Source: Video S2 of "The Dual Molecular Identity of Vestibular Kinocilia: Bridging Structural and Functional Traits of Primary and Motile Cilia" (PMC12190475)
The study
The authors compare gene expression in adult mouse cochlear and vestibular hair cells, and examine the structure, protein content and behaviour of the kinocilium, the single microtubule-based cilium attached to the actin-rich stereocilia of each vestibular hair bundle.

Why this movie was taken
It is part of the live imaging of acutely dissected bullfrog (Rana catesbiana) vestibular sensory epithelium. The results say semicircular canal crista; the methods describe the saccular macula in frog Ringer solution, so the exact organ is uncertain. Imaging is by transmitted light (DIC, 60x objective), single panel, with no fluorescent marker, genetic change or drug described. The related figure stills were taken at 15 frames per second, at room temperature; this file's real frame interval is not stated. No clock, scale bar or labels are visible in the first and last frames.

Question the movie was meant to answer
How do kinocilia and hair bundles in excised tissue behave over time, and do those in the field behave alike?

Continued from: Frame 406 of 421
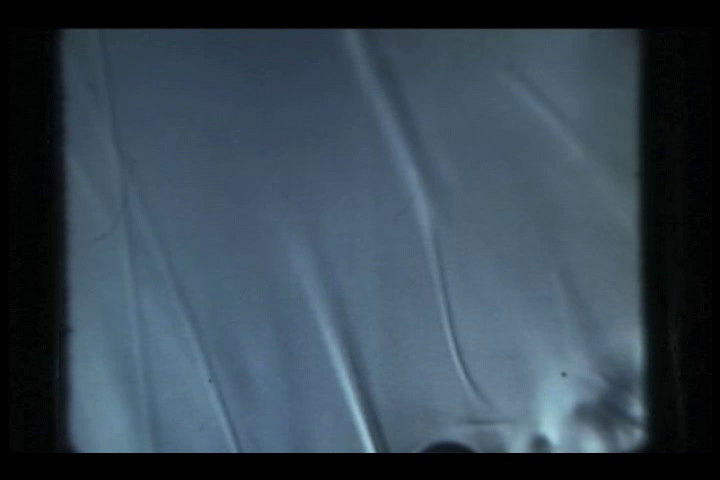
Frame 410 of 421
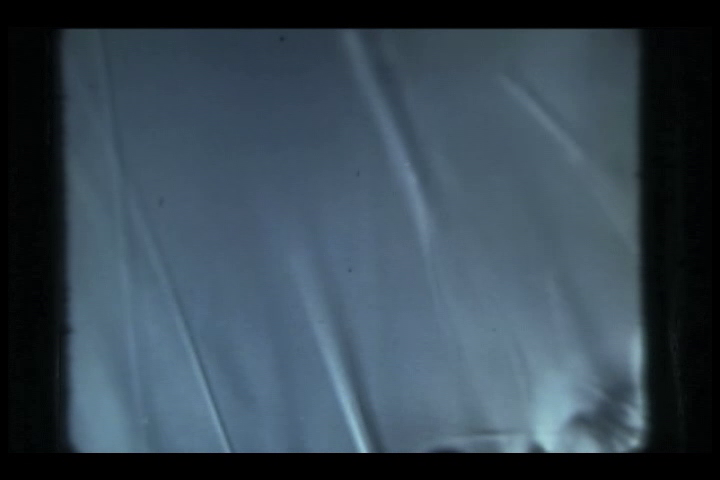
The kinocilium finishes one bend and starts the opposite one, as expected if dynein-driven curvature travels outward along the axoneme and a new bend then begins near the base. Its shaft hooks most strongly at frame 407, where its tissue end reaches toward the clump. By 408 the hook has faded from the tissue end first, while the part near the thick segment stays sharp; 408 and 409 repeat one image. By 410 only a faint line continues from the segment's blunt tip, while a short curved line appears beside the clump close to the tissue, much as at frames 271 to 272. This is probably the next bend forming in the cilium's basal part. The line below the tip may be the fading bend, the straight non-motile neighbour, or both.

The neighbouring shafts are displaced briefly with the tissue and move back, but they do not bend. The deep bends at 386 and 407 are 21 frames apart, which fits two beats of the faster rhythm. One frame in five repeats the one before it throughout the movie, typical of film transferred to video, so the rate in hertz remains unknown.

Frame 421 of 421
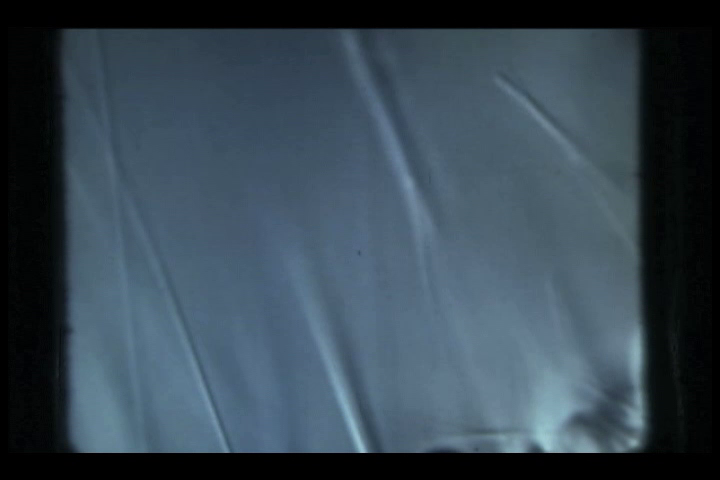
The kinocilium completes one more full beat, and the whole order can now be followed: clump-side swing, return to the thick segment's tip, deep bend, release. At frames 411 to 412 the bend that lay near the tissue at 410 has moved outward, leaving the shaft as a faint diagonal on the clump side. The cilium comes into line with the segment's tip by 415, bends deeply by 417 to 419, and by 421 has straightened and faded, closely matching 410. This 11-frame recurrence fits the faster rhythm, though real time remains unknown.

The outer process stays sharp from 412 onward, so focus loss alone cannot explain the stroke. It resumes its small sway as the tissue settles. At 419 and 421 the shaft stands apart from the segment's blunt stub, as expected if it passes beside the segment rather than arising from it.

The movie therefore ends with one cilium still cycling, probably dynein-driven, one neighbour rocking slightly in time with it, and a straight shaft and a short process that do not beat. Whether the still ones lack motility, are damaged or are held cannot be told here, nor whether the beat gates transduction.

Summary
Vestibular kinocilia normally link the hair bundle to an overlying membrane and pass on force. Here one kinocilium also moves itself. It beats from the first frames to frame 421, probably because axonemal dynein slides microtubule doublets. Each stroke runs in one order: a deep bend, a swing toward the tissue clump, then a straighter return. Bends appear first near the tissue and travel outward (271–275, 410–412), as in most eukaryotic cilia (PMC9536576), so the cilium's base is probably at the tissue. A companion recording, very probably of the same field, shows it entering between two rounded cells. The thick segment beyond it is therefore unlikely to be its stereocilia; it is probably a group of kinocilia lying together, including a straight one that does not beat. The period is about 13.3 frames until near frame 250 and about 10.7 from frame 277. One frame in five is a repeat, so these are roughly 10.6 and 8.6 distinct images. Real frequency is unknown; at 15 images per second they would be near 1.4 and 1.7 Hz. Amplitude shows no obvious loss, so ATP supply probably lasts.

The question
The movie answers partly. It clearly shows that a kinocilium in excised tissue can bend rhythmically, and that processes in one field do not behave alike. The short process stays still while the cilium completes a beat (230–245). The straight shaft keeps its line while the cilium crosses from one side of the segment to the other (253–270), and both shafts are visible together at 337–338 and 347–349. The outer process does move. It sways at the beat rhythm by less than a tenth of the cilium's sweep, roughly half a cycle out of step, without a visible travelling bend. It is probably rocked by fluid or a shared attachment, though a weak beat of its own is not excluded. The outward-travelling bend makes flow or drift an unlikely cause of the main stroke. The movie does not show how common motility is, whether the still processes are all kinocilia, whether beating occurs in the intact organ, or whether it gates transduction.

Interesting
The stroke appears three-dimensional. The shaft leaves focus during the swing and lies on the opposite side of the thick segment in the deep bend (310, 385, 419). I am fairly sure it leaves the plane, less sure of its path. Fast volumetric imaging would resolve it.

The cilium separates from the thick segment well beyond that segment's end (208, 260–262, 391), so its outer part is not firmly held there. How it joins its own stereocilia is out of view. In frogs, links connect the kinociliary bulb to nearby stereocilia; where there is no bulb, they join a long stretch of the shaft (PMC3337639). Imaging the base at high resolution while the cilium beats would test whether the bundle moves with it.

The rhythm quickens by about a fifth across the focus disturbance near frames 250–277 and then holds. ATP, calcium or cAMP could have changed dynein activity, but altered filming speed is possible, so confidence in a biological cause is low. Timestamped high-speed recordings while altering each factor, with transduction current or calcium measured in the same cell, would test this and any effect on signalling.

